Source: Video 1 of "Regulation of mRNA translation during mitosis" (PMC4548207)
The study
The authors measure mRNA translation in G2, mitosis and G1 in RPE-1 cells, a non-transformed human epithelial line. They then study one gene, Emi1, an inhibitor of the anaphase promoting complex bound to Cdh1 (APC/Cdh1), which marks proteins for destruction.

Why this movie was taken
It compares two living RPE-1 cells going through division in one field. One expresses Aurora A-GFP and mCherry-Emi1; the other expresses only Aurora A-GFP. According to the text, the mCherry-Emi1 comes from a plasmid without Emi1's own untranslated regions (UTRs). Aurora A is an APC/Cdh1 substrate, so GFP brightness is the readout of its level. Green should be Aurora A-GFP and red mCherry-Emi1; the caption does not state the colours. Neighbouring cells differ in red and green brightness. Single panel, widefield epifluorescence, 40x air objective, 37°C; 20 min between images, 25 frames (about 8 h if none is missing). No printed clock or scale bar, and no labels mark the two cells.

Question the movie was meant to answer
How does the Aurora A-GFP signal behave as a cell divides, and does it differ between a cell with mCherry-Emi1 and one without?

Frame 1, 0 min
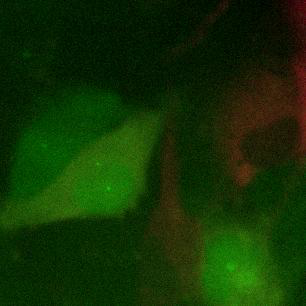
These RPE-1 cells carry a reporter of protein destruction at the end of mitosis. Aurora A, a kinase that matures centrosomes and helps build the spindle, normally accumulates through G2, peaks in mitosis and is then degraded after APC/Cdh1 tags it with ubiquitin during mitotic exit. Emi1 blocks APC/Cdh1 in S and G2 and is itself normally removed in early mitosis. The experiment asks whether Emi1 made from a plasmid lacking its own UTRs, and so probably freed from their translational control, keeps APC/Cdh1 inhibited and spares Aurora A-GFP after division.

At the start, the two overlapping cells are flat and spread, so they are in interphase. One has Aurora A-GFP without detectable mCherry, diffuse apart from a faint dot. Its neighbour has both proteins: mCherry-Emi1 is mainly cytoplasmic, while Aurora A-GFP also fills the nucleus and marks two bright dots, most likely centrosomes. Their separation, with the nucleus still intact, suggests G2 approaching mitosis. A third bright cell, beside the mCherry-only neighbours, also has both: a centrosome-like GFP spot, and clear mCherry in the cytoplasm around a darker nucleus. Beyond the GFP-only cell lies another cell barely above background, with one faint GFP dot. Neighbours that show mainly mCherry cannot report Aurora A. Because starting levels differ, each cell's GFP must be compared with its own earlier level.

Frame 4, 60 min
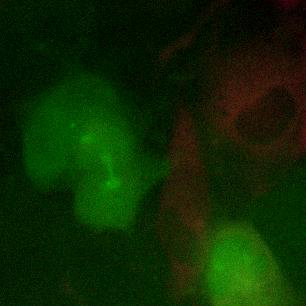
The Emi1-expressing cell completes mitosis, so added mCherry-Emi1 has not blocked chromosome segregation or mitotic exit. By 20 min its Aurora A-GFP has moved onto a compact bipolar spindle, confirming the G2 reading; by 40 min the cell is elongated and furrowing, with Aurora A on two well-separated poles. At 60 min it has two spreading daughters, and a GFP streak between them is probably residual midzone or bridge microtubules.

Its mCherry signal drops sharply between 20 and 40 min, although rounding should concentrate light from the cell. That points to real loss of mCherry-Emi1, in keeping with the known route: Plk1 phosphorylation, then destruction through SCF-βTrCP. Aurora A-GFP dims from 40 to 60 min, at the poles and in the cytoplasm. Destruction is probably beginning, though flattening and spindle disassembly would also dim it, and plenty remains. The GFP-only neighbour is still in interphase, so no comparison is possible yet.

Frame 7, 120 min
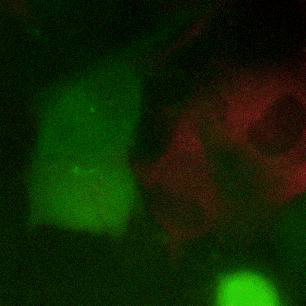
The divided cell's daughters have settled into early G1 without a clear collapse of Aurora A-GFP. The spindle poles shrink and the streak between the daughters thins as the mitotic microtubules disassemble, but by 120 min a dot and a short line of GFP still remain there, probably centrosome and remnant bridge microtubules. Diffuse GFP remains 80 min after furrowing. Slow or incomplete destruction would explain this, as would renewed synthesis. The daughters overlap the GFP-only neighbour, so part of the brightness may be summed. Their faint mCherry has roughly doubled from its low point at 60 min and follows the outline of the daughters, so Emi1 is probably returning, though it is still weak. The dimmer region beyond them, with one dot, is probably the GFP-only cell, still in interphase.

The third cell is entering mitosis. Its two centrosomes flank the nucleus at 80 min, and it then rounds and brightens in Aurora A-GFP, partly because rounding thickens it. Its cytoplasmic mCherry also brightens as it rounds, to a maximum at 100 min around a still darker nucleus. By 120 min it is lower and spread through the whole cell, yet still detectable, so a second mitotic loss of Emi1 seems to have begun.

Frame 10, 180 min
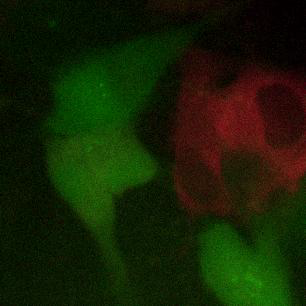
The divided cell's daughters are rebuilding mCherry-Emi1 in early G1 while keeping much of their Aurora A-GFP. Their summed mCherry has climbed back to about half its level at the start as they spread and extend a tail, and diffuse GFP is still strong about 140 min after furrowing. This fits Emi1 returning early enough to restrain APC/Cdh1, though continued Aurora A synthesis could contribute. mCherry also brightens in neighbouring cells, so part of the rise may be focus or thickness. The thin GFP line between the daughters breaks into faint dots over the same hour.

The GFP-only cell gains no mCherry and now meets the daughters at a sharp border, which strengthens its identification. It remains in interphase, but its body brightens and its single dot has become two close dots by 180 min, perhaps centrosomes beginning to separate in G2.

The third cell has probably divided: rounded at 120 min, it is elongated and tapering by 140 min, then spreads into two bright lobes. Its mCherry-Emi1 falls to less than half its level before rounding was complete and stays low but detectable, so Emi1 drops in this mitosis too. Its Aurora A-GFP dims but remains high; flattening accounts for some of that fall, so destruction cannot yet be judged.

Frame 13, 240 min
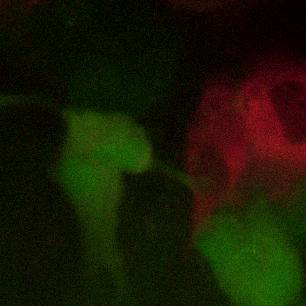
The GFP-only cell now provides the comparison: without detectable mCherry-Emi1, it destroys Aurora A soon after division. Its paired centrosomes did mark late G2. By 200 min Aurora A-GFP outlines a bipolar spindle, and by 220 min two bright daughters joined by a narrow bridge still carry it at their poles. By 240 min only a faint haze remains where they were, with roughly 15% of the summed GFP of 20 min earlier. Spreading cannot explain this, because the flat mother at 180 min was much brighter. A fall this large within 20 min fits APC/Cdh1 switching on at mitotic exit.

The Emi1-expressing daughters show no matching loss: their summed Aurora A-GFP is about the same at 180 and 240 min, some 200 min after furrowing, with mCherry still rising in their cytoplasm and GFP stronger in probable nuclei. Their brightness therefore did not depend on overlap with the GFP-only cell. Returning Emi1 probably restrains APC/Cdh1. The third cell's daughters also stay bright about 100 min after dividing; their mCherry is weak but clearly above the GFP-only cell's, which had none even at its brightest in GFP.

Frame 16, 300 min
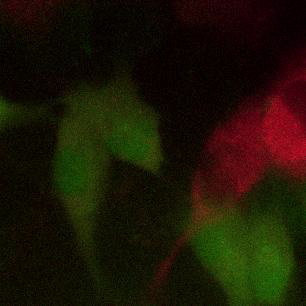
The difference between the two divisions has held: the GFP-only daughters finish clearing Aurora A, while the Emi1-expressing daughters keep nearly all of theirs. The haze over the GFP-only pair falls to background by 260 min and does not recover, as expected if APC/Cdh1 stays active in G1. A faint dot moving nearby is not theirs; it belongs to the dim cell beyond them, where it has been followed since the start of the movie.

The Emi1-expressing daughters hold diffuse Aurora A-GFP about 260 min after furrowing, strongest in their probable nuclei. They look dimmer because they spread and separate and because the field's background glow declines; their summed GFP falls by less than a tenth from 240 min. Their mCherry-Emi1 keeps rising modestly, so destruction, if any, is slow or balanced by synthesis.

The third cell's daughters are now clearly two cells, also with GFP-rich nuclei, and hold their brightness about 160 min after division. mCherry-Emi1 rises in them too and stops at their free edge, away from the strongly mCherry-positive neighbour, so glow from that neighbour cannot account for all of it. They are a second example of a cell that keeps both proteins.

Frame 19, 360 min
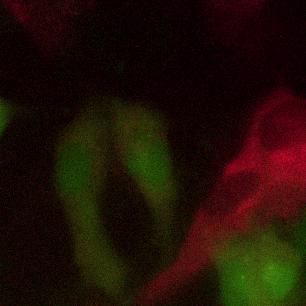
The protection of Aurora A persists: about 320 min after furrowing, the Emi1-expressing daughters still hold diffuse Aurora A-GFP, strongest in their probable nuclei, with mCherry-Emi1 in their cytoplasm. Their summed GFP does not fall over this hour, so any continuing destruction is balanced by synthesis. A small dot, probably the centrosome, shows in the upper daughter at 320–340 min. The daughters meanwhile elongate and draw apart, showing that they spread and move like interphase cells despite retaining a mitotic kinase.

Where the GFP-only daughters lay, Aurora A stays at background. The faint dot of the neighbouring dim cell drifts past and is barely visible by 360 min.

The third cell's daughters remain bright about 220 min after dividing, and by 340–360 min each shows a centrosome-like dot, though focus could contribute. Their mCherry-Emi1 goes on rising to near its level before that cell divided, although the strongly mCherry-positive neighbour now extends past them and adds some light. That neighbour and the cell beside it keep dark nuclei within bright cytoplasm, as they have throughout, supporting a mainly cytoplasmic location for mCherry-Emi1.

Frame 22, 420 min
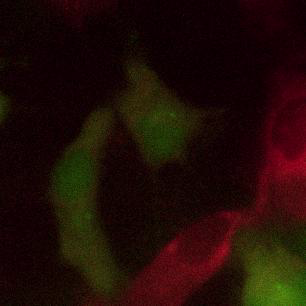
The Emi1-expressing daughters go on keeping Aurora A well into interphase, about 380 min after furrowing. Diffuse Aurora A-GFP still fills their probable nuclei, and mCherry-Emi1 stays in the cytoplasm. Their summed GFP is unchanged over the hour. The upper daughter dims slightly as it retracts its long tail, rounds briefly and spreads new protrusions by 420 min, so thinning and shape probably explain that. The dot in the upper daughter becomes distinct by 380–400 min and one appears in the lower daughter by 400 min, probably Aurora A at their centrosomes; flattening or focus could have revealed them, so they need not mean new accumulation.

The GFP-only daughters do not regain Aurora A; their area stays at background.

The strongly mCherry-positive neighbour migrates away from the third cell's daughters, which are partly leaving the field. The cytoplasm it uncovers carries a clear mCherry signal with a sharp edge, at least as strong as in the Emi1-expressing daughters, which confirms that they express mCherry-Emi1 and are a second protected example.

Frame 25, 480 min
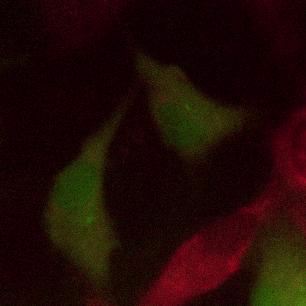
The Emi1-expressing daughters end the movie still holding Aurora A, about 440 min after furrowing, so their protection outlasts mitotic exit by hours. Their summed Aurora A-GFP does not fade over the last hour; if anything it rises slightly, mostly in the lower daughter, so synthesis at least keeps pace with any destruction. It remains strongest in their probable nuclei, while mCherry-Emi1 stays in the cytoplasm. One dot or closely paired dot per daughter persists through the interval, sharpening in the lower cell, which strengthens its reading as the centrosome; none shows the widely separated pair that preceded division. The daughters keep crawling apart, the lower one broadening at its base and thinning its tail toward its sister.

The GFP-only daughters show no recovery about 260 min after dividing.

The third cell's daughters stay bright as they leave the field, with clear mCherry in the exposed cytoplasm, so they remain a second protected example. Together this supports returning Emi1 restraining APC/Cdh1 in G1, but with so few cells, differing starting levels and possible continued synthesis, it does not measure degradation directly.

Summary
APC/Cdh1 normally destroys Aurora A as cells leave mitosis, and Emi1 inhibits APC/Cdh1. The Emi1-expressing cell starts in probable G2 with two separated centrosomes, builds a spindle by 20 min and furrows at 40 min. Its mCherry-Emi1 falls sharply during mitosis, as expected if Emi1 is destroyed there, is lowest at about 60 min, and is back to about half its starting level in the daughters by 180 min. Some Aurora A-GFP is probably lost around division, but the daughters then keep it: their summed signal is no lower at 480 than at 180–240 min. Their apparent dimming comes from spreading and a falling field background.

The GFP-only cell forms a spindle at 200 min and has two daughters joined by a bridge at 220 min. It loses about 85% of its Aurora A-GFP by 240 min, reaches background by 260 min and does not recover. A third cell, with clear cytoplasmic mCherry, rounds by 120 min and probably divides by 140 min; its mCherry falls and returns, and it also keeps Aurora A-GFP, so it is a second protected example. The simplest reading is that Emi1 returning in G1 keeps APC/Cdh1 at least partly inhibited.

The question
Aurora A-GFP concentrates on centrosomes and spindle poles in the two cells whose spindles are seen, but its fate afterwards differs. Without detectable mCherry-Emi1, it collapses between 220 and 240 min, and the 180 min frame shows that the flat mother was much brighter, so spreading alone cannot explain the loss. With mCherry-Emi1, daughters still hold it at 120, 240, 360 and 480 min.

The movie answers clearly for these cells, but only partly as a general claim. There are two divisions with mCherry-Emi1, one of them partly outside the field, and one without; starting levels differ, and continued synthesis is uncontrolled. It also has no Emi1 with its own UTRs, so it cannot test translational control.

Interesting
1. mCherry-Emi1 falls in mitosis and returns in G1, in both mCherry-positive cells. Losing the UTRs may leave mitotic destruction intact, so protection would depend on resynthesis. I am confident of the fall and return, less so of the cause. Plk1 inhibition or a degron mutant would test the loss; blocking translation at anaphase would test the return.

2. Retained Aurora A-GFP is strongest in probable nuclei, while mCherry-Emi1 looks mainly cytoplasmic. In RPE-1 cells overexpressing Aurora A, it is often excluded from interphase nuclei, and inhibiting APC/C raises the share of cells with nuclear Aurora A (PMC9936162), so nuclear retention may itself reflect blocked APC/Cdh1. Little nuclear Emi1 may suffice, or Emi1 may shuttle. The patterns are clear, although there is no DNA marker. Emi1 forced into or out of the nucleus, with a histone marker, would separate these ideas.

3. Daughters spread, crawl and show single or closely paired centrosome-like dots despite retaining Aurora A for about 440 min. In cells lacking Cdh1, Aurora A activity still drops at mitotic exit, as its activator TPX2 is degraded, but rises again above normal in G1 (PMC7328152). The kinase here may therefore be largely inactive at first and partly active later. The behaviour is clear; kinase activity is unknown. Staining for phospho-T288 would test activity, and a PCNA reporter would show whether S phase comes early.

